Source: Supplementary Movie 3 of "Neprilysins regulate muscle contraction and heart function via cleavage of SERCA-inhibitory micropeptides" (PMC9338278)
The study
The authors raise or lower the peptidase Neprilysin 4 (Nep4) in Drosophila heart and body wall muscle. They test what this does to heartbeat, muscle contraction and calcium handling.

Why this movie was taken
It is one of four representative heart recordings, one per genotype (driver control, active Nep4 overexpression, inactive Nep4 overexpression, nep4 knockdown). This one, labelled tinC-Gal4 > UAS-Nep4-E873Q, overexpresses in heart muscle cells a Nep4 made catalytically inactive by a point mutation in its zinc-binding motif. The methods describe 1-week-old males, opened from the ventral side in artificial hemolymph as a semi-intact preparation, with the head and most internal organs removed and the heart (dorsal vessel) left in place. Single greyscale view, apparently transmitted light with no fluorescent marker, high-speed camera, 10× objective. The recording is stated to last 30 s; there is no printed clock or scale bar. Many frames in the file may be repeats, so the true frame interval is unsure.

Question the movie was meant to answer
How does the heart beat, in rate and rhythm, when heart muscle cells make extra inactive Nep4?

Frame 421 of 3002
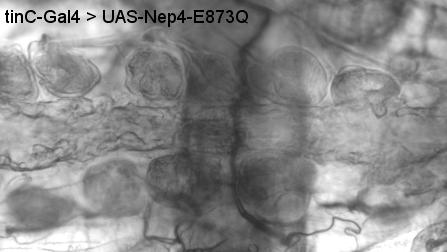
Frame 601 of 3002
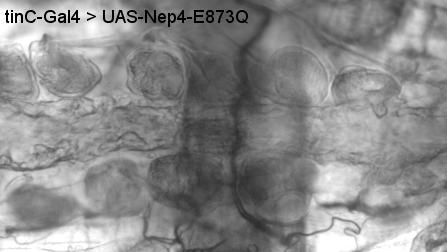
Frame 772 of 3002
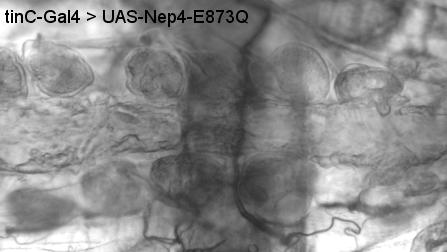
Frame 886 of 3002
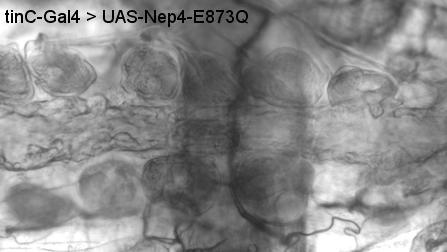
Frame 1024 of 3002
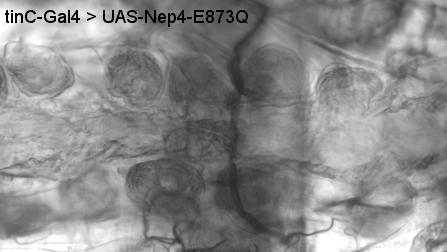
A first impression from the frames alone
One on-time beat with a smaller lengthwise stroke and no recoil overshoot. My earlier whole-file measurement found one beat near frame 2430 that arrived on schedule but had a reduced lengthwise stroke and no overshoot. The contact sheets here stop at frame 1024, so I cannot re-inspect it. It suggests that pacemaker timing and lengthwise mechanical output can separate for a single beat. Inference: a heart segment outside the view may have failed to contract, or calcium release was weaker in that beat, or an alary or other non-cardiac muscle twitched. If diameter change was normal while lengthwise stroke fell, the lengthwise pull would come from tissue other than the visible circular myofibrils.

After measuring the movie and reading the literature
One heartbeat squeezed normally but barely moved lengthwise
In 1 of 50 beats of one fly heart, the tube walls moved inward about normally and nearly on time, but the usual lengthwise slide was halved and its backswing vanished; the cause lies out of view and is untested.

In 1 of 50 beats of one heart, two motions that normally go together came apart. The walls usually move inward while the tube and attached nephrocytes slide rightward, then swing left past rest. In the beat at frame 2431 the slide reached 11 px against 16-24 px in the other 49, with no leftward swing.

Only every sixth frame was available, so I aligned beats in phase. Forward stroke was 0.53 of normal (z -4) and recoil absent (z -9), while the lower wall moved inward 0.91 of normal at the left and 1.08 at the right. Two-wall diameter could not be tracked reliably. Without chosen regions, this beat still supplies the movie's two strangest frames. It came 58.1 frames after the previous beat, against 59.3±2.2. No kept frames repeat and edge tissue did not jerk.

The cause is untested: the tissue left of the view and its calcium were not recorded. Just before the beat the left wall bulged outward 0.74 px, more than in any other beat, and optical flow agrees. This suggests that tissue beyond the left edge contracted out of turn, pushing fluid in, resisting the rightward pull and leaving no pull back. I give this about 35%, because several results speak against it. Beat 1963 also bulged, by 0.56 px, with normal stroke and recoil; across the other beats more bulge goes with more recoil, not less. Recoil was already low at 2197 and 2257 and stayed low for two beats afterwards, which fits unsteady lengthwise muscle or a neighbouring segment failing (about 25%). The left tissue rested about 0.7-0.8 px away for a time after the beat, and the largest pre-beat motion was in a cell beside the tube, which fits alary or body-wall muscle (about 30%). Weak calcium release in the visible heart is unlikely.

In the control 0 of 46 beats looked comparable, and none of 45 showed an unusual bulge, although that test was weakly specific. The RNAi heart was too irregular and the active-Nep4 heart was not scored. One beat says nothing about inactive Nep4.

The paper scores rate and period variability, shows one transverse line and reports normal calcium handling for this genotype. Nearest opened work counts ectopic beats by calcium at one chamber (PMC4087024). What remains new is narrow: one beat whose lengthwise travel, but not its narrowing, was lost. Key papers on heartbeat reversal could not be read. Calcium imaging along the whole heart at full frame rate would decide.

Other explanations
1. An out-of-view segment or the ventral longitudinal muscle failed or weakened in this beat (about 0.25). For: would remove recoil and cut lengthwise motion with normal walls; recoil was already low at 2197 and 2257 and after the beat, so lengthwise output was unsteady for a spell. Against: does not by itself predict the bulge.
2. Non-cardiac muscle (alary, body wall) or a small reposition of the attached tissue held the tube (about 0.3). For: strongest pre-beat motion is at the lower-left cell beside the tube; left nephrocyte and wall rest about 0.7-0.8 px away after the beat, for a time. Against: edge tissue shows no jerk and shifts only 0.07-0.17 px; peripheral motions near 421, 1270 and 1440 left those beats' stroke normal.
3. Weaker calcium release in the visible heart (about 0.05). Against: wall motion 0.91 and 1.08 at the two ends; calcium itself not imaged.
4. Sampling or file artefact (about 0.03). Against: no repeated kept frames, phase-corrected departure of 4-9 SD, several samples affected. A real step in image position exists at frame 1500, far from this beat.

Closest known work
Nearest opened: PMC4087024 (passages). It counts ectopic beats and asystoles by GCaMP in the conical chamber of semi-intact Drosophila hearts, including young flies. Same: isolated irregular events in similar hearts. Differs: one recording site, ectopic defined as an event during or right after relaxation, no lengthwise or wall motion. Left as new: one beat in which lengthwise travel departs while wall motion and timing stay near normal.
Dulcis and Levine 2005, PMC6725498: could not be opened; title only, from the reference list in a check. Glutamatergic innervation initiates retrograde contractions in adult Drosophila; may cover changeover beats, not checked.
Wasserthal 2007, J Exp Biol: title only, periodic heartbeat reversal in Drosophila; not checked.
PMC6121077 (opened, passages) and PMC2944847 (abstract only): mosquito heart alternates contraction direction; what I saw says nothing about collision beats.
PMC10744189 (opened, passages): review of ventral longitudinal and alary muscles; no single-beat separation in the passages read.

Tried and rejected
Missed peak by 60-ms sampling: rejected by phase alignment. Proportional weakening: rejected, walls 0.91 and 1.08. Stage shift or whole-preparation jerk: not seen at edges.
Against my own reading: bulge predicts neither low stroke nor low recoil in other beats, and beat 1963 is a counter-example. Onset delay at the left (4.5 frames against 1.6-2.8) depends on the raised left baseline, and a plot with another reference gave only a modest departure, so it is not relied on.
Control bulge test: largest control values 1.5-2.1 robust SD in 45 beats; the same coarse test puts this beat at 4.5, but also frame 2701 at 4.5 and 2527 at 16.3, so it is weakly specific (2527 was not checked by eye and may be a mistimed onset).
Discarded: upper right wall, mid-tube wall and summed diameter (templates jump in systole); the fixed-template stroke track in a check misses about half the main-movie peaks, so its control stroke range is only rough. RNAi and active-Nep4 movies were not scored for matching beats.

